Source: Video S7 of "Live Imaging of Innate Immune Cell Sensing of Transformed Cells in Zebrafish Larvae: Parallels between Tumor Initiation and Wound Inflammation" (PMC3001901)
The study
The authors express oncogenic human HRas (V12RAS) in skin cells of living zebrafish larvae, film innate immune cells around them by confocal microscopy, and compare this with skin or fin wounds.

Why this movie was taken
To follow different leukocyte classes in two settings. Left (A): Tg(fli:eGFP, LysC:DsRed) larva with a fin wound, edge drawn as a white line in at least the early frames. Right (B): Tg(kita:GalTA4, UAS:V12RASeGFP, fli:eGFP, LysC:DsRed) larva, unwounded as far as stated, with V12RAS mucus-secreting skin cells carrying membrane eGFP (green outlines). Fli:eGFP labels early myeloid cells green; LysC:DsRed is red, so cells with both look orange. Arrows mark example cells: pink, Fli+LysC-MPOlow (macrophages); blue, Fli+LysClowMPO-; red, Fli+LysChighMPOhigh (neutrophils); green, Fli+LysC-MPO-. No MPO reporter is listed for these larvae. The bright green vertical band on the left is not named. No clock is printed; methods give 1 frame/min for videos generally. Scale bars 48 µm.

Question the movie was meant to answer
How, if at all, does each leukocyte subtype behave around a wound and around V12RAS cells?

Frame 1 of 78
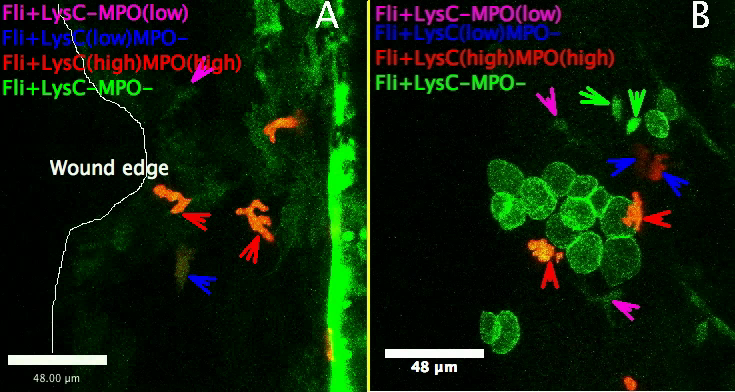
Two larvae let us compare how innate immune cells respond to tissue damage and to oncogene-expressing skin. In other zebrafish work, wounded epithelium releases signals such as hydrogen peroxide that draw neutrophils in quickly, while macrophages clear debris. The test here is whether intact skin cells carrying V12RAS also attract leukocytes, and which classes respond. Fli:eGFP marks the myeloid cells and LysC:DsRed separates them by level. MPO is not reported here, so the class names rest on the authors' assignments.

At the fin wound, neutrophils with strong LysC signal already lie in the tissue, one close to the edge and others deeper. Their bent, lobed bodies suggest active crawling. A LysC-low cell and a faint macrophage are also nearby.

In the other larvae's skin, V12RAS cells form a cluster of rounded cells outlined by membrane eGFP, with a few outliers. Two neutrophils lie against the cluster, at least in projection, and two LysC-low cells sit just outside it. The Fli-only cells are compact and close to an outlying V12RAS pair, and the marked macrophages are dim. Neutrophils are therefore near both targets at the start, but one frame cannot show whether they were recruited, are engaging these cells or are passing by.

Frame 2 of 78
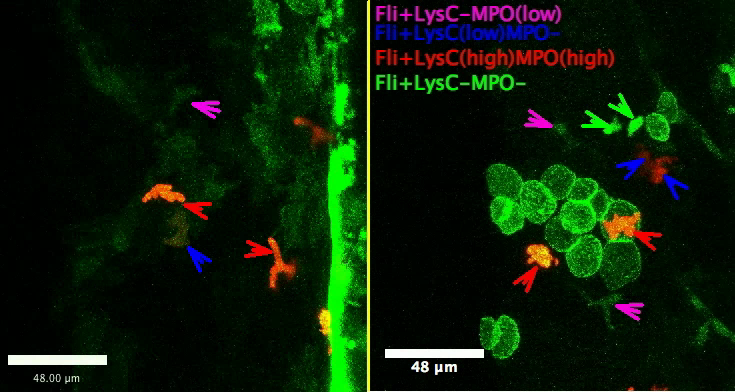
Neutrophils at the fin wound are crawling, but not all toward the damage. The one nearest the edge straightens and pushes its front up to roughly where the margin was drawn, while the marked deeper one moves about 20 µm away from it. An unmarked neutrophil also shifts inward and dims, perhaps by changing depth. Such split directions suggest searching or shuttling rather than one simple inward pull, although two frames cannot exclude brief detours. The LysC-low cell moves about 17 µm to lie beneath the edge neutrophil, so this class is motile too, while the macrophage barely shifts.

Around the V12RAS cells, movement is more local. One neutrophil spreads from the cluster's flank across an RAS cell, consistent with surface probing, though the projection cannot prove contact. The other stays at the margin and becomes more compact. One Fli-only cell shifts about 10 µm toward its neighbour near the outlying pair; the LysC-low cells and macrophages largely hold position. The RAS cells show no clear damage.

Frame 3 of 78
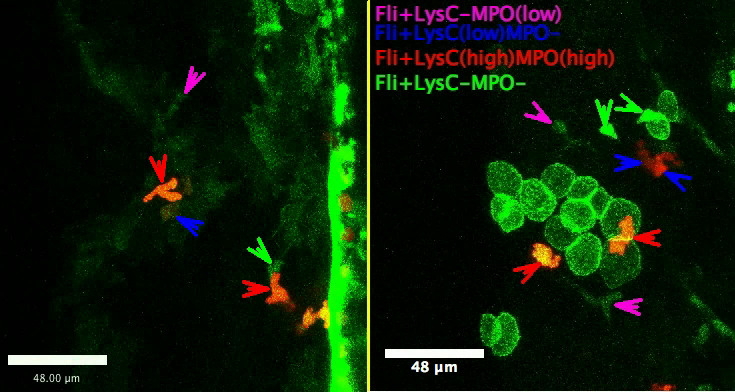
Neutrophils at the wound keep crawling without a shared heading. The one nearest the edge stays put but forks, with two lobes pointing back into the tissue, as if testing competing directions. The deeper one shortens and shifts about 12 µm roughly parallel to the margin, leaving a Fli-only cell visible at its rear; that cell may be following it or may have been hidden beneath it. Another strongly labelled leukocyte extends out of the bright band toward the wound side, perhaps entering the fin tissue. Several round LysC-positive bodies also sit along the band in this frame only, so leukocytes are probably being carried along inside it, as in a blood vessel. The LysC-low cell becomes compact and moves about 10 µm closer to the edge neutrophil.

Around the V12RAS cells, a Fli-only cell moves about 8 µm onto the outlying pair while its neighbour edges away, so this class is also motile and may engage RAS cells. The neutrophil over the cluster lengthens across the border between two RAS cells, extending the earlier probing. The LysC-low cells and macrophages largely hold position, and the RAS cells remain intact.

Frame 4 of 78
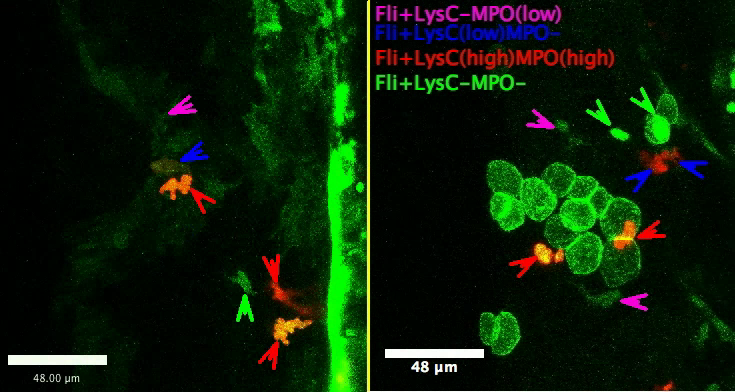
Leukocytes are leaving the bright band and moving into the fin. The strongly labelled cell that straddled the band at frame 3 is now free of it, about 15 µm further toward the wound, with a tapered tail pointing back. This supports the entry suggested earlier; if the Fli-bright band is a vessel, it could be extravasation, but the frames do not show this. The neighbouring neutrophil instead stretches back toward the band, so headings still differ. The Fli-only cell moves about 17 µm woundward, away from that neutrophil, which weakens the idea that it was following. A LysC-low cell now lies on the other side of the edge neutrophil, crawling past it or replaced by the second dim cell there.

Around the V12RAS cells, the Fli-only cell rounds up over one member of the outlying pair, suggesting close engagement, though projection cannot separate covering from engulfment. The flank neutrophil sends a lobe toward the cluster, and a macrophage spreads near its border. The RAS cells remain intact.

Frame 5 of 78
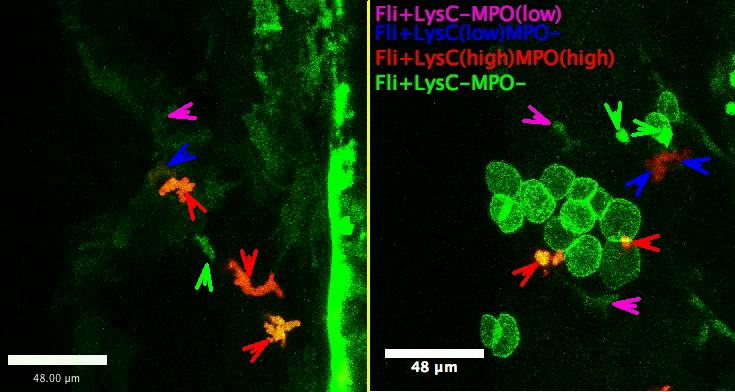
Two leukocyte classes now move through the fin in the same direction. The deeper neutrophil, in the fin since the start and stretching back toward the bright band at frame 4, advances about 17 µm woundward as a long, curved cell, its front reaching the spot the Fli-only cell has just left. That cell stretches out and moves about 25 µm ahead, toward the edge neutrophil. They may share a wound cue or a tissue path, though the response is not uniform: the Fli-rich neutrophil that has just come out of the band stays put, extending lobes several ways, and the edge neutrophil flattens in place. The LysC-low cell dims beside it, probably sinking or slipping underneath.

Around the V12RAS cells, the Fli-only cell on the outlying pair draws into a wedge at one side and the RAS outline beneath reappears whole. This favours transient covering over the engulfment left open at frame 4. The neutrophil over the cluster shrinks to a small spot at the cell border, having retracted or moved out of focus, perhaps between RAS cells. The LysC-low cells stay close to the outlying pair.

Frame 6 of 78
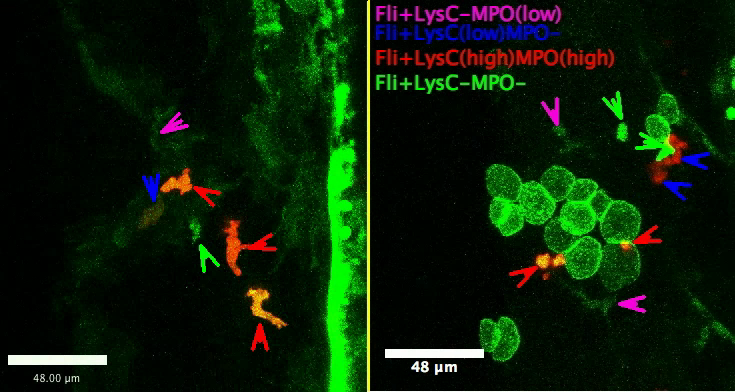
Neutrophils entering the fin now look polarised for migration and share a heading. The one that was extending lobes in several directions resolves into a broad front and a thin tail pointing back to the bright band, and shifts about 14 µm woundward. The long neutrophil ahead retracts its rear and swings its front to run more nearly parallel to the margin, advancing about 18 µm, while the Fli-only cell leads by a further 9 µm or so. This file strengthens the idea of a common cue or tissue path. The edge neutrophil only reshapes in place, whereas the LysC-low cell reappears about 20 µm away on its other side, so it probably slipped beneath it.

Around the V12RAS cells, the action shifts to the outlying pair: one LysC-low cell extends about 9 µm up to it and overlaps the Fli-only cell there, while the other separates and lags. Two classes may thus be converging on the same RAS cells. The neutrophils at the main cluster barely move.

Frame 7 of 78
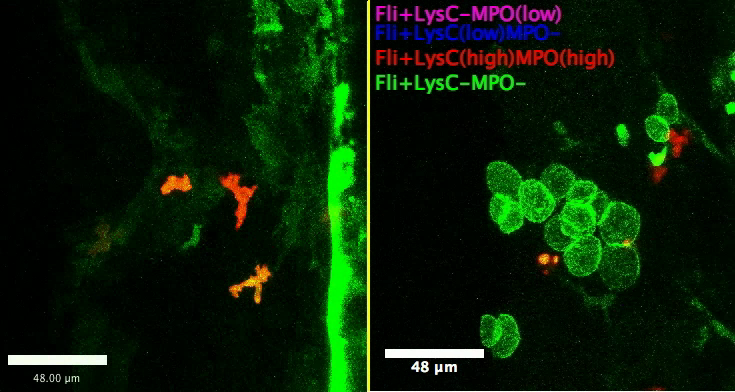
Neutrophils keep advancing through the fin, but the orderly file breaks up, weakening the shared-path idea. The middle one runs about 24 µm roughly parallel to the margin, overtaking the Fli-only cell, which bends and almost stalls. Its front forks into two lobes above a tapered rear, while the neutrophil behind withdraws its thin tail and becomes three-pronged, with one long arm pointing woundward. Both are probably steering by splitting and choosing between protrusions. The edge neutrophil compacts in place. A dim, spread LysC-low cell now lies about 28 µm further from the bright band, either a fast crawl or a different cell. Faint LysC signal also appears at the band, possibly another leukocyte arriving.

At the outlying V12RAS pair, contacts change hands: the Fli-only cell backs off about 7 µm toward the lagging LysC-low cell, while the other LysC-low cell remains against the RAS cell. Engagement there looks brief for one class, with the RAS outlines still intact. The neutrophils at the main cluster stay nearly stationary.

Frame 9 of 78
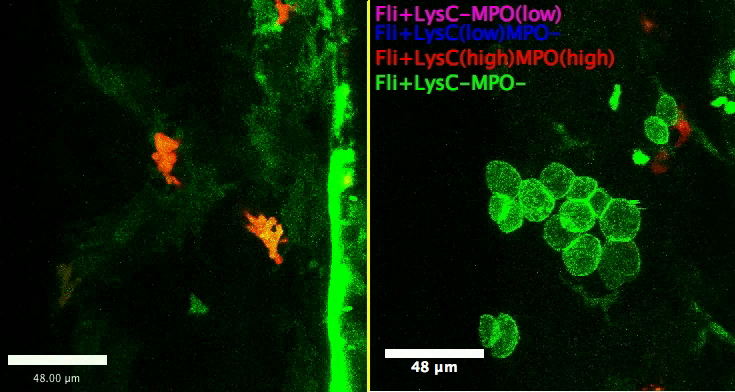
Neutrophils in the wounded fin now gather into pairs. The middle one stretches to about 35 µm and meets the edge neutrophil, then pulls in its rear until the two form one clump. The signal at the bright band was indeed another arriving leukocyte: it emerges as a rounded cell and merges in projection with the rear neutrophil, whose higher Fli signal still stands out. Fresh LysC signal in the band hints at more arrivals. Neutrophils elsewhere can attract each other through relayed signals such as LTB4, but a shared path could also bring them together. The Fli-only cell instead crawls about 33 µm away, roughly parallel to the margin, so the classes diverge.

Around the V12RAS cells, both neutrophils vanish from the main cluster, by leaving or changing depth, and the RAS cells remain intact. At the outlying pair, both Fli-only cells retreat, while a LysC-low cell stays against it. RAS-cell contact therefore looks transient for neutrophils and Fli-only cells so far.

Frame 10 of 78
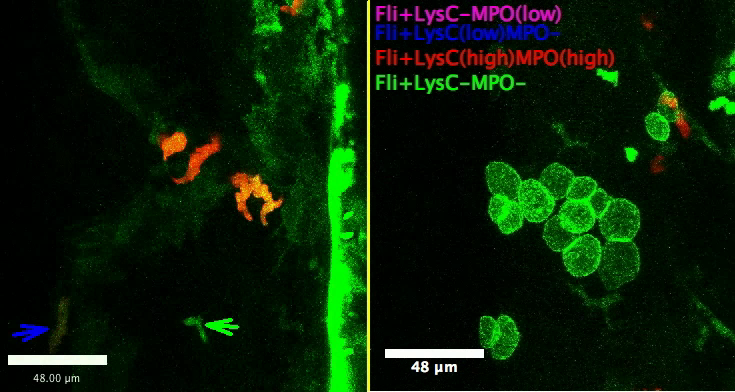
Neutrophil contact at the fin wound proves brief. The clumped pair splits within a frame into a rounded cell with a short tail and a stretched one about 30 µm long, so they met without staying joined. The rear pair shifts about 19 µm toward them, mostly parallel to the bright band, and opens into an arch joined at the front with two trailing legs, the Fli-richer one still distinct. Attraction between neutrophils or a common cue could explain this. The LysC-low cell elongates and crawls about 20 µm away from them, and the Fli-only cell thins and moves about 11 µm the same way, so the classes keep diverging. The LysC signal in the band vanishes without a cell emerging there, so frame 9's hint of another arrival is unsupported.

At the outlying V12RAS pair, LysC signal now overlaps the upper RAS cell while some remains beside it: the LysC-low cell has probably extended over it, or another has joined. Both Fli-only cells retreat further, and the main cluster still lacks neutrophils.

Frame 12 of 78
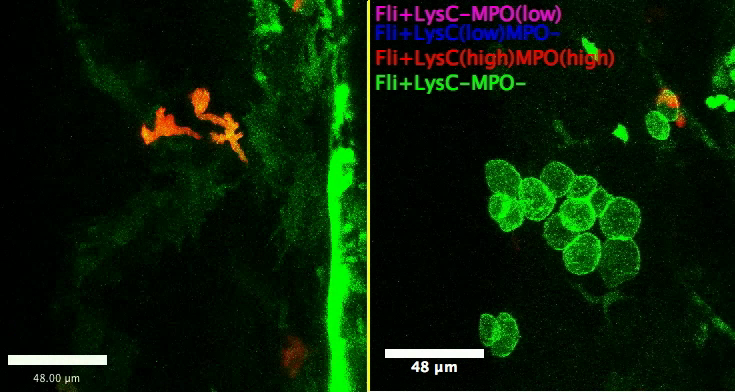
Neutrophils around the fin wound keep meeting and regrouping while the other classes leave the area. The rear pair crawls about 35 µm in two frames, catching the leading neutrophils so that all four briefly line up in a near-continuous chain. They then re-sort: two appear merged in a broad mass with a trailing tail, while a rounded cell stays linked by a thin strand to the Fli-richer, many-branched one. The strand may be a stretched rear rather than a true connection. Repeated meeting fits neutrophil-to-neutrophil attraction, but a common cue remains possible. The LysC-low and Fli-only cells continue on their course out of view, confirming the divergence. A dim LysC-positive cell appears beside the bright band, so arrivals may be continuing after all, although it could have risen from deeper tissue.

At the outlying V12RAS pair, LysC signal persists over one RAS cell while the part beside it shrinks, suggesting sustained engagement without visible damage. One Fli-only cell retreats further; the other moves about 11 µm without getting much closer or farther. The main cluster stays free of neutrophils.

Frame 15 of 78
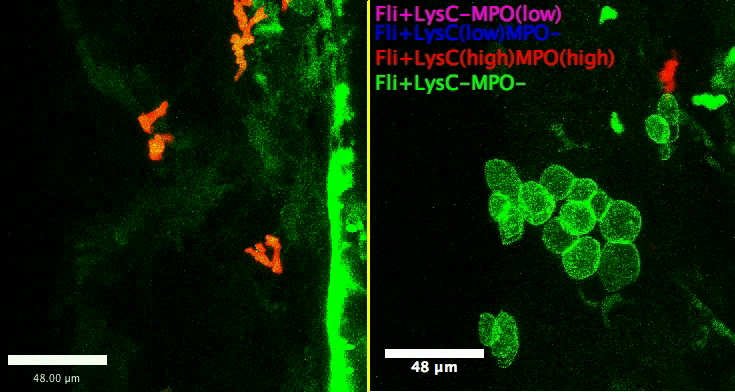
Neutrophils at the fin wound disperse again. The Fli-richer cell and its partner travel about 45 µm roughly parallel to the bright band, lining up end to end at frame 14 with the Fli-richer one behind, while the other two stay within about 10 µm of the wound margin, barely moving, and separate. Regrouping therefore seems temporary. The dim arrival crawls about 50 µm in three frames, also mainly along the band, and ends with forked protrusions; its brightening probably means it rose into focus. At frame 14, a string of round LysC-positive bodies fills the band for one frame only. This suggests rapid passage through a blood vessel, either several leukocytes or one caught repeatedly during the z-scan.

At the outlying V12RAS pair, the LysC-positive cell slides off the RAS cell until only its tip touches. Its LysC signal has brightened, which could suggest a neutrophil, but it can be followed back to a cell the authors mark LysC-low at frame 6, and it still carries much less Fli for its LysC than the marked neutrophils here. LysC-low therefore remains the better label, with the brightening probably from coming into focus. Several RAS outlines lengthen in the same direction, probably from larval movement during the scan rather than damage.

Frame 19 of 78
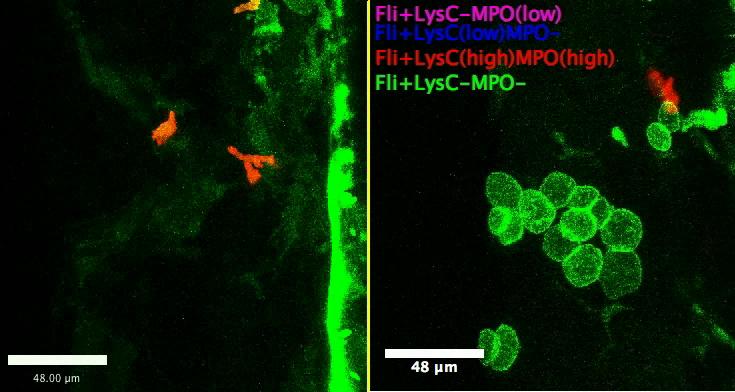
Neutrophils in the wounded fin now part company, and two head back into the tissue. One of the central pair pulls free of its partner at the margin, stretches, then crawls steadily toward the bright band, ending about 53 µm from its start with a three-pronged front, while its partner stays within about 10 µm. The recent arrival reverses too, moving about 25 µm back to the band by frame 17 and then vanishing, so it probably sank or slipped behind the band; entry into a vessel is unproven. The Fli-richer cell is nearly out of view. Neutrophils are known to leave zebrafish wounds by reverse migration (PMC3401556), but this could equally be shuttling.

At the outlying V12RAS pair, the LysC-positive cell loses contact by frame 18, then overlaps the RAS cell again, so its engagement is repeated touching. A different Fli-only cell, which had waited on the far side of the pair, sends a long process across at frame 18 and by frame 19 reaches the edge of the RAS cells. One earlier Fli-only visitor has left view, while the other stays on the near side. The RAS outlines lose their elongation, supporting motion rather than damage, and the main cluster still has no neutrophils.

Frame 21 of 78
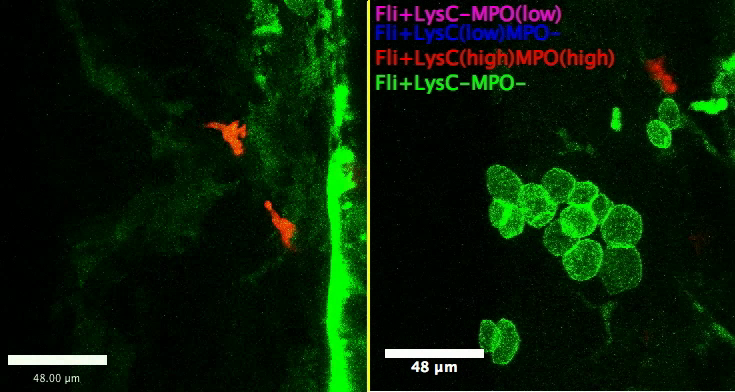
Both remaining neutrophils now crawl away from the wound side, strengthening the case for retreat from the fin edge, although shuttling is still possible. The three-pronged leader settles its direction: it withdraws one arm, then a second, and its body flows into the third. It covers about 34 µm, mostly along the bright band and mostly in the last frame, leaving its rear where that arm's tip had been. Its former partner, until now nearly stationary, extends an arm toward the band and follows it for about 32 µm, reaching close to the leader's earlier position with a thin tail behind. A shared path or neutrophil-to-neutrophil signalling could explain the delayed follow. The Fli-richer cell has left view.

At the outlying V12RAS pair, the LysC-positive cell pulls back again, opening a gap of a few micrometres, and the Fli-only cell on the far side draws in its process, so its reach was brief as well. These look like short inspections. All RAS outlines remain intact. Faint LysC signal beside the main cluster may be a deeper leukocyte.

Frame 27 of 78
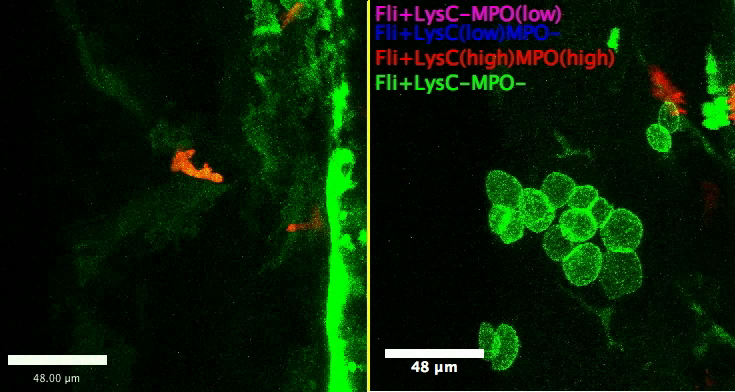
Neutrophils are still being supplied to the wounded fin while earlier ones leave the imaged tissue, so traffic runs both ways. A new LysC-positive cell with strong Fli signal crosses the bright band from its far side, then crawls about 55 µm woundward in four frames, trailing a tail that points back to the band. The crossing could be under or over the band, so it does not prove exit from a vessel. The former follower fades by frame 24, probably by going deeper. The leader dims beside the band too; a cell reappearing there at frame 25, probably the same one, crawls about 20 µm back, then turns toward the band and fades again. This weakens frame 21's case for steady retreat and favours shuttling.

At the outlying V12RAS pair, the LysC-positive cell withdraws, then overlaps the upper RAS cell again: another repeat visit. One Fli-only cell instead leaves steadily, covering about 39 µm, while another LysC-positive cell appears beyond the pair. The RAS outlines remain intact.

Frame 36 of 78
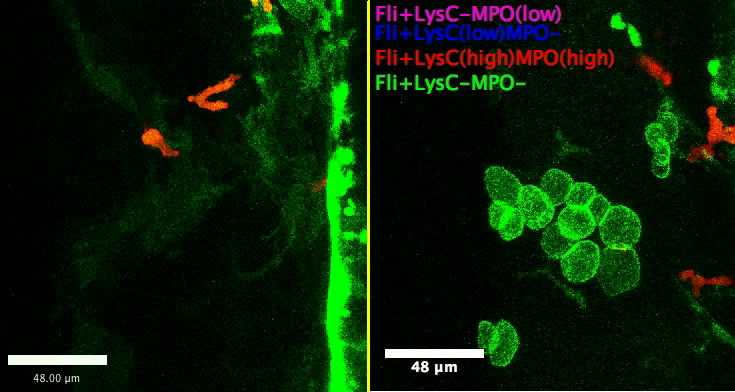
Neutrophils at the fin wound keep shuttling rather than settling. The Fli-rich one runs about 30 µm parallel to the bright band, then doubles back and reaches the drawn margin. Meanwhile a redder LysC-positive cell emerges at the band and crawls about 60 µm to meet it there by frame 34. That cell may be the one that faded at the band earlier, so frame 27's "supply" may partly be recirculation. They separate again, and one turns back with a forked body, though close crossing obscures which. A dim cell resembling the LysC-low class passes near the band around frames 29-31.

Around V12RAS cells, the LysC-positive cell slides over the upper outlying cell again, then withdraws by frame 33, while another branched one nears the pair. In the last frame only, that pair becomes a string of smaller outlines; scan-time motion or real fragmentation could explain this. A further LysC-positive cell crawls about 40 µm to within 20 µm of the main cluster. A faint Fli-positive cell, probably a macrophage, stretches out and creeps about 20 µm along the cluster's border, clearer travel than this class has shown so far. Two Fli-only cells meet away from the pair.

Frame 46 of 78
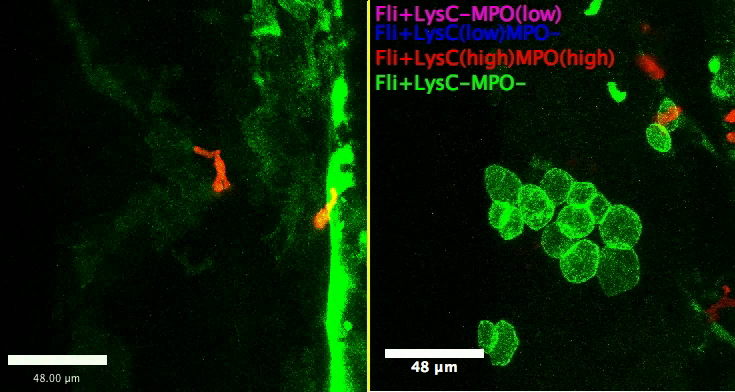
Neutrophils keep moving both ways across the wounded fin. One pauses at the margin until about frame 39, then crawls some 40 µm back toward the bright band in two bouts, ending with a rounded front and a thin, bent tail. The forked neutrophil leaves view. A LysC-positive cell straddles the band throughout, sliding only about 16 µm along it before its body bulges out on the wound side. This slow passage could be squeezing through a vessel wall, but crawling over the outside would look the same. Macrophages move here too: a thin, branched one, marked by the authors, creeps woundward at 2-3 µm/min, far slower than the neutrophils, as expected for this class.

At the outlying V12RAS pair, a bright, Fli-poor LysC-positive cell, its class uncertain, comes onto the upper cell between frames 41 and 43 and stays to the end, another visit after a gap. Both outlines are whole again by frame 38, so frame 36's apparent fragmentation was scan-time motion. A Fli-only cell loops away, then returns to within about 30 µm. Two macrophage-like cells close in on the main cluster from opposite sides, possibly surveying it; the lower one fades by frame 46 and the upper one reaches the border. The cluster remains intact.

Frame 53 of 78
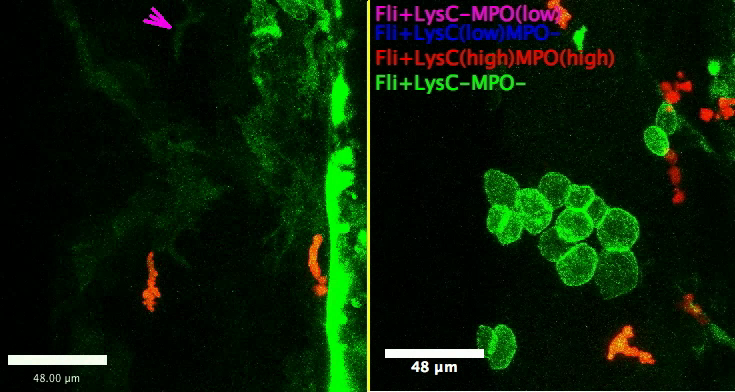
Neutrophils in the wounded fin keep reversing. The one heading back to the bright band turns around by frame 47, when its thin end trails and a many-lobed front faces the other way. It then crawls about 60 µm obliquely, away from the band and along the fin, but ends about 40 µm from the drawn margin, no nearer than it began. That fits wandering or shuttling better than either retreat or pursuit of the edge. The cell straddling the band pulls its tail clear by about frame 51 and stretches alongside. Meanwhile, round LysC-positive bodies again fill the band for frame 47 only. This repeat strengthens the vessel reading and makes slow extravasation more plausible, though crawling off the outer surface is not excluded. Two fin macrophages move slowly in different directions: one nears the margin, while another leaves it, covering roughly 30 µm.

At the outlying V12RAS pair, the LysC-positive cell slides from the upper cell across the lower one after frame 49 and out beyond it, as a second moves in beside the upper cell. Both RAS cells remain intact, so visitors turn over without visible killing. A Fli-only cell departs, moving about 30 µm. The upper macrophage tucks against the cluster and fades. Near the main cluster, a Fli-rich, LysC-positive cell enters view and comes within about 20 µm, branching as it approaches.

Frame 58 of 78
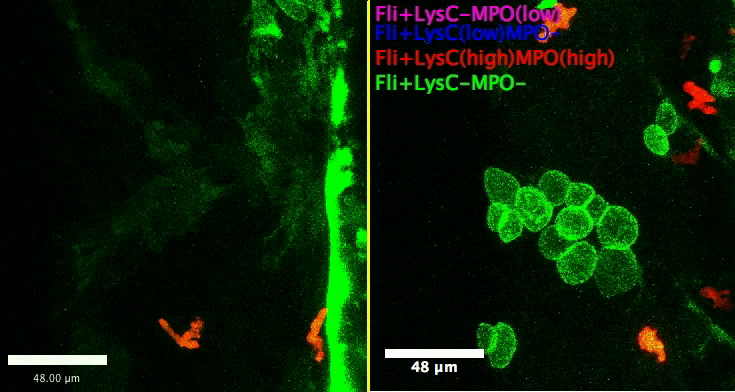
Neutrophils in the wounded fin reverse yet again. The one that had crossed the fin slides on until frame 55, then swings its front toward the bright band, trailing a thin straight tail, and by frame 58 has turned its lobed front once more. It ends about 30 µm away, mostly along the band and farther from the drawn margin, so shuttling still fits best. The neutrophil beside the band dips back over it, then pushes a new front out on the same side and moves about 33 µm along it. Overlap is thus reversible, which weakens slow extravasation and favours crawling on the outer surface. Round LysC-positive bodies fill the band again at frame 56, and more dimly at frame 54, further supporting a vessel.

At the outlying V12RAS pair, LysC-positive cells bunch together just beside it, then separate, and a dim one curls close to the lower cell by frame 58 without clear contact. Near the main cluster, the Fli-rich neutrophil retracts its arm and backs off about 11 µm without touching. A distant Fli-only cell slips past another neutrophil. The RAS cells remain intact.

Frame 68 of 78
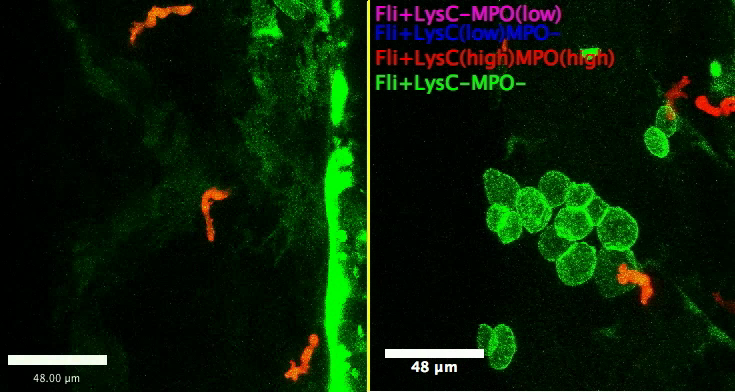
A neutrophil reaches the main V12RAS cluster again, the first clear contact there since the early visitors vanished by frame 9. The Fli-rich cell that had backed off stretches into a column toward the cluster, pulls in its rear, and by frame 68 has moved about 30 µm, its lobed front overlapping the nearest RAS cell. Directed attraction is plausible, but another LysC-positive cell approaches to roughly 30 µm, backs away and fades. A macrophage reappears at the cluster's border and spreads beside it. At the outlying pair, a dim, Fli-poor LysC-positive cell touches the lower RAS cell from about frame 59, spans both at frame 64, then slides over the upper one, so one leukocyte inspects both members in turn. RAS outlines stay intact.

In the wounded fin, one neutrophil crawls about 60 µm along the bright band, withdrawing a woundward arm and then hooking its front toward the band, yet its path around the indented margin leaves it nearer the wound. The cell beside the band slides free, fitting crawling outside it, while another enters view at frame 64 and approaches the margin. Round LysC-positive bodies fill the band at frames 60 and 66 only, again fitting rapid vessel transit.

